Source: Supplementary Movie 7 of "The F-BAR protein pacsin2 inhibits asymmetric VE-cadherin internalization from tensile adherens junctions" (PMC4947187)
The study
The authors use cultured human umbilical vein endothelial cells (HUVECs) to study pacsin2, an F-BAR protein (a family that binds curved membranes), at cell-cell junctions built on the adhesion molecule VE-cadherin. They focus on focal adherens junctions (FAJs): interrupted junction pieces, oriented perpendicular to the cell border and attached to pulling actin bundles.

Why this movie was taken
It is one of several live recordings pairing pacsin2 with different junction markers, to follow it while junctions remodel. The HUVECs express pacsin2-GFP and p120-catenin-mCherry; p120-catenin is part of the VE-cadherin complex and marks the junctions. No drug treatment is stated. Three panels show the same field: left, pacsin2-GFP (grey); middle, p120-catenin-mCherry (grey); right, merge (pacsin2 green, p120-catenin red, overlap yellow). Widefield microscopy, 63x oil objective, one frame every 30 s for 17 min; the printed clock (min:s) runs from 00:00 to 17:00. No scale bar is given.

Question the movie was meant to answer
Where is pacsin2 relative to p120-catenin at FAJs, and does this change over time as the junctions remodel?

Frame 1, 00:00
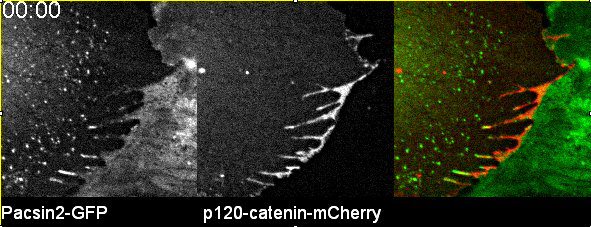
This is a junction between neighbouring endothelial cells, the barrier cells that line vessels. VE-cadherin bridges the two membranes, and p120-catenin binds its cytoplasmic tail, where it masks an endocytic motif [PMC8110786]. Where actin bundles pull on the contact, the junction is drawn into FAJs, which must yield under tension without coming apart. Pacsin2 binds curved membrane through its F-BAR domain, and the recording asks whether it occupies particular parts of these FAJs and keeps that position as they remodel.

At the start the border is already strongly FAJ-like: p120-catenin forms a nearly continuous seam with a comb of fingers reaching into one cell's territory. In related endothelial junctions a leader cell pulls away and the rear of the junction is left drawn into the follower [PMC8110786], so the pull here probably comes from the neighbour, not from the cell the fingers enter. The spaces between fingers, dark for pacsin2, mostly carry diffuse p120 well above the neighbour's level, so they are probably thin parts of the first cell rather than gaps. That cell has diffuse p120-catenin-mCherry and scattered pacsin2 puncta, probably vesicles or caveolae; its neighbour has bright, diffuse pacsin2 and almost no cytoplasmic p120 signal. Mosaic expression therefore means the junctional p120 label probably comes mainly from the first cell, while both cells could supply pacsin2 at the fingers.

Pacsin2 is concentrated on only some fingers, at their far ends, partly overlapping p120 and partly extending beyond it; the upper fingers have little. One frame cannot show whether these ends are advancing or retracting.

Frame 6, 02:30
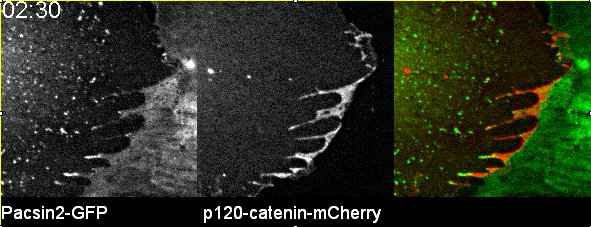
The junction is remodelling unevenly: long FAJs hold their length while contact between them is rebuilt. The short p120-catenin finger in the upper comb shortens, then by 01:30 joins the FAJ below through a small mesh, and the narrow seam at their base broadens into a web. The neighbour's diffuse pacsin2 fills part of this region, so its edge has probably spread over or under the first cell, creating overlapping membrane where new VE-cadherin contacts can form. Above the vertex, sparse p120 strands likewise become a lacy network.

Pacsin2 does not mark the new web strongly. It remains concentrated toward the tips of lower FAJs, brightening on one finger while fading from a middle tip, so its recruitment differs between FAJs and changes within minutes. Curvature or tension could govern this; neither is measured. The spaces between fingers seem to carry faint diffuse p120, favouring thin cytoplasm of the first cell over open gaps.

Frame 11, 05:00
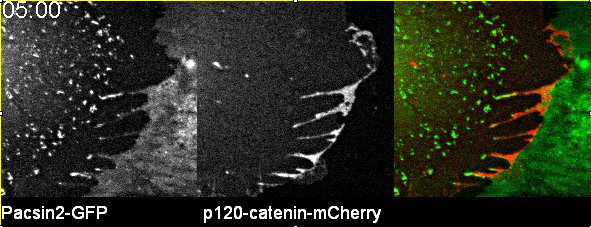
Pacsin2 is being recruited onto an FAJ that already exists. The uppermost p120-catenin finger barely changes length, yet its faint pacsin2, which had flickered there in the first minute, strengthens from about 03:30 into a bright rod along the distal half by 05:00. p120 in the middle of that finger rises by about half over the interval, up to 04:00, and is still high at 05:00, so pacsin2 arrives on membrane that has not lost its p120. The middle finger's tip patch peaks near 03:30–04:00 and fades, while a lower rod condenses to a short spot at its tip as that FAJ shortens slightly; p120 changes little on these. Pacsin2 therefore probably follows local conditions, perhaps membrane bending as tension changes, with no single relation to p120 amount.

In the upper comb, the neighbour's broad tongue narrows to a strand and the merged FAJs straighten into one, suggesting that pulling has outweighed spreading there. Lower down, the neighbour's edge slips back slowly, while a faint p120 mesh at the seam, already present at 02:30, spreads into the neighbour's territory by 04:00–05:00, probably a thin protrusion of the first cell forming new overlap.

The first cell's pacsin2 puncta become brighter and more conspicuous near the comb, though a focus shift could contribute; delivery to FAJs is not seen.

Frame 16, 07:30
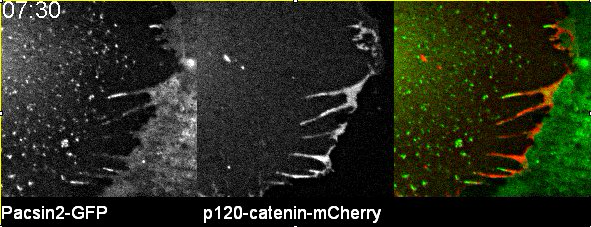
The neighbour is drawing back along the lower comb, and contact between FAJs begins to open. Its pacsin2-filled edge there withdraws about twice as fast as in the previous interval, and the p120-catenin seam shifts with it, so one FAJ lengthens from its base and the earlier mesh shrinks at the moving seam. A dark area lacking both labels, first visible near 05:00, enlarges between the bases of the second and third FAJs; the seam between the third and fourth breaks by about 07:00; and a larger dark area spreads under the lowest FAJ. Intercellular gaps are likely, since the spaces between fingers elsewhere keep diffuse p120.

Pacsin2 is redistributed among FAJs meanwhile. On the long lower FAJ its bright tip is lost between 05:30 and 06:30 as the p120 tip draws back slightly, although the rest of the FAJ stays strongly labelled. Over the same time pacsin2 spreads along the faint lowest FAJ, which then shortens from its far end. The uppermost FAJ keeps its distal rod while its tip withdraws slightly and p120 beneath the rod falls by about a quarter, not at the FAJ's base, so p120 may be leaving where pacsin2 has gathered. Pacsin2 also leaves FAJs that keep p120, so it probably has its own recruitment and release cycle.

Above the vertex, a new pacsin2 rod forms from about 06:30 on a short p120 strand as the network's loop loses its clear outline.

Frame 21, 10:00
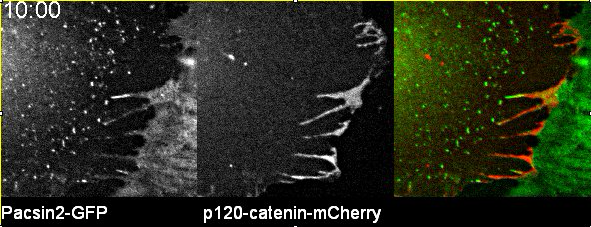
Pacsin2 can stay in place while p120-catenin beneath it is lost. On the uppermost FAJ, p120 draws back from the distal end over this interval and roughly halves under the rod, while its base stays bright, so general fading is not the cause. The pacsin2 rod holds its length and now extends well past the p120 label. Loss of p120 need not mean loss of VE-cadherin: in other endothelial junctions p120 leaves the pacsin2-positive rear ends, priming VE-cadherin there for endocytosis [PMC8110786]. The rod therefore probably marks curved membrane at the junction's rear that no longer holds p120.

Elsewhere pacsin2 turns over faster. Above the vertex the first rod fades by about 09:00 while another forms on the strand below near 08:00–08:30 and is gone by 10:00, as the p120 strands reorganise into parallel fingers. The lowest rod shortens from its far end to a spot, and the third FAJ gains a brief tip spot near 08:30–09:30.

The neighbour keeps retreating. Between the third and fourth FAJs a dark area lacking both labels opens, probably a small gap, and the one under the lowest FAJ grows by about half. Along its own line, the lowest FAJ's pacsin2 is now cut off from the neighbour by this area, which suggests that the first cell carries it. The neighbour's pacsin2 becomes striated roughly along the FAJs, perhaps reflecting aligned actin bundles. The first cell's puncta cluster disperses, so at least some are mobile, favouring vesicles over fixed caveolae.

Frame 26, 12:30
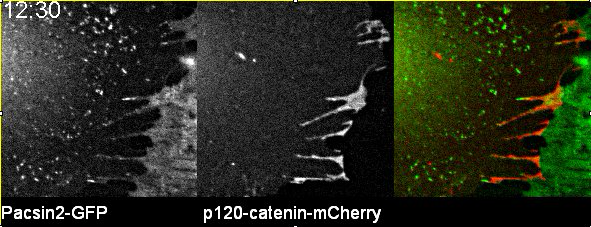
The neighbour continues to draw its edge back, fastest along the lowest part of the comb, and contact gives way between FAJs rather than along them. The seam of the lower comb shifts toward the neighbour while the fourth FAJ's p120-catenin tip barely moves, so that FAJ lengthens at its base, and the seam between the two lowest FAJs thins sharply. The dark area between the third and fourth FAJs more than doubles, leaving only an isolated p120 remnant at its margin, and another opens at the vertex, edged by a thin p120 strand on the first cell's side. Both lack either label, making intercellular gaps more likely.

The uppermost pacsin2 rod holds until 11:00, then its tip withdraws abruptly by 11:30 and stays there. The p120 tip retreats more gradually and without pause, so pacsin2 and p120 ends nearly coincide at 11:30 and pacsin2 projects beyond p120 again by 12:30. The rod's step back resembles sudden release of a tethered end, from tension loss or membrane recoil, while p120 loss from behind it goes on separately.

On the lowest FAJ, pacsin2 regrows from a spot into a short, bright distal rod. The short p120 strand that carries it, detached from the neighbour, joins the tip of the FAJ beside it by about 12:00, and p120 thickens into a knot there; the small rod near the seam fades. Recruitment is thus reversible and local.

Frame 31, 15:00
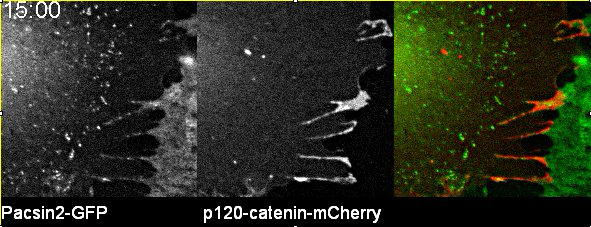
The uppermost FAJ is now collapsing, and its pacsin2 goes with it. The distal rod persists until 13:30, then shortens to a spot by 14:00 and to a trace by 15:00 as the p120-catenin finger draws back to a stub. Pacsin2 is probably released as the curved membrane extension is resorbed, though sliding back with the tip would look similar at first.

On the lowest FAJ the order differs: pacsin2, lying just beyond the p120 tip at 12:30, overlaps the p120 knot by 13:30–14:00, then weakens without disappearing while the knot stays bright. Strong p120 there therefore does not require equally strong pacsin2.

The neighbour keeps retracting. The p120 seam between the two lowest FAJs, already thin, looks interrupted by 15:00, the gap between the third and fourth FAJs nearly doubles again, and the gap at the vertex rounds up, its p120 now mostly at the margin. The FAJs below the uppermost one still hold.

Near its free edge, the first cell builds a ruffle-like patch rich in pacsin2 and faint p120 from 13:30, probably folded membrane. Its puncta rearrange between frames, some looking tubular.

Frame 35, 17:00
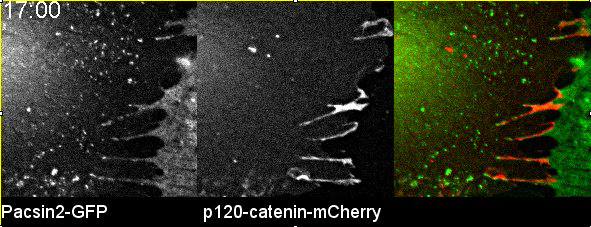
Pacsin2 is returning to FAJ tips that had lost it, so its recruitment can repeat on an established adhesion. On the long FAJ below the uppermost stub, a distal signal strengthens from 15:30–16:00; the third FAJ shows pacsin2 just past its p120-catenin tip by 17:00, and the fourth builds a small tip spot from 15:30. Above the vertex, a long FAJ gains a bright pacsin2 rod between 16:30 and 17:00. The lengths of the second and fourth FAJs barely change, so this asymmetric position does not require visible retraction of the tip.

The lowest FAJ remodels most. A pacsin2-rich strand splays from its p120 knot at 15:30–16:00 and realigns by 16:30, as the ruffle-like activity reaches its tip. By 17:00 p120 forms a loop there, with pacsin2 at the far end, probably folded membrane of the first cell. That cell's ruffling lower margin also moves forward beside this FAJ, toward the retreating neighbour, as expected if it is the follower.

Next to the vertex gap, the broad p120 web narrows and a pacsin2-bright strip of the neighbour separates its upper arm. The seam between the two lowest FAJs stays interrupted as a dark area opens, so along this lower comb attachment now depends largely on the FAJs, which still hold.

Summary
VE-cadherin and its partner p120-catenin hold these endothelial cells together, and where actin bundles presumably pull, the contact is drawn into FAJs. Pacsin2, a curvature-binding protein, joins parts of these FAJs, mostly toward their far ends.

At 00:00 a nearly continuous p120 seam carries a comb of FAJs, with pacsin2 on only some of them. By 05:00 the upper contact has been rebuilt and the uppermost FAJ has gained a distal pacsin2 rod without lengthening. p120 then declines beneath that rod and has withdrawn from its end by 10:00; the rod persists until about 13:30 and fades as the FAJ collapses to a stub by 15:00. Other FAJs gain and lose pacsin2 within minutes, and some tips regain it by 17:00.

Meanwhile the neighbour draws back, slowly at first and faster from about 05:00, most along the lower comb. The seam follows it, lower FAJs lengthen at their bases, and dark areas, probably gaps, open between them from 05:00–07:30 and enlarge afterwards. By 17:00 the seam is interrupted at several places, but most FAJs still bridge the cells, and the first cell's lower margin is advancing behind the neighbour.

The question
The movie answers this partly. Pacsin2 favours the distal part of FAJs, overlapping p120 or extending past it, while the seam and most FAJ bases show little enrichment beyond the neighbour's diffuse signal (00:00, 05:00, 10:00). Because the seam shifts toward the neighbour, these tips form the trailing end of the moving junction, where pacsin2 is also found in related recordings and later work, inside the follower cell [PMC8110786].

The relation changes over time. On the uppermost FAJ pacsin2 arrives while p120 is still strong (03:30–05:00), p120 beneath it then falls by about a quarter by 07:30 and by over half by 10:00, and pacsin2 disappears during collapse (13:30–15:00). Later work also finds p120 released from pacsin2-positive rear ends, but with p120 leaving before pacsin2 arrives [PMC8110786]; here p120 falls mainly afterwards. On other FAJs pacsin2 leaves while p120 stays, and it returns to some (15:30–17:00), so no single rule links the two. One junction cannot show what recruits pacsin2 or whether it protects adhesion.

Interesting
1. Pacsin2 persists where p120 has withdrawn (10:00). It may mark a curved membrane tube at the junction's rear; p120 loss alone does not show that VE-cadherin has gone. Later work describes a tubular recycling compartment with pacsin2 at such ends [PMC8110786]. I am confident of the offset, less so of the tube in this cell; VE-cadherin labelling in the same FAJ, a membrane marker and correlative electron microscopy would test it.

2. The dark areas enlarge between FAJs while most FAJs hold (05:00–17:00). FAJs might act as tethers that limit separation during retraction. Gaps are likely, because spaces that the first cell still fills keep diffuse p120 and these do not, but unproven, since thin unlabelled cytoplasm could look alike; a membrane dye or a substrate-accessibility permeability assay would show them, and laser cutting of single FAJs would test tethering.

3. Which cell supplies FAJ pacsin2 is not resolved here, because both cells carry the same tag. The first cell, the probable follower, is the likelier source of the bright rods: around 10:00 the lowest rod is cut off, along its own line, from the neighbour, and a companion recording with two differently tagged pacsin2 pools finds FAJ pacsin2 from one cell only. The faint strands that run continuously from the neighbour's edge by 17:00 may instead be its own thin processes. My confidence is moderate; tagging only one cell, together with p120, would assign the source in this setting, and photobleaching would measure exchange.

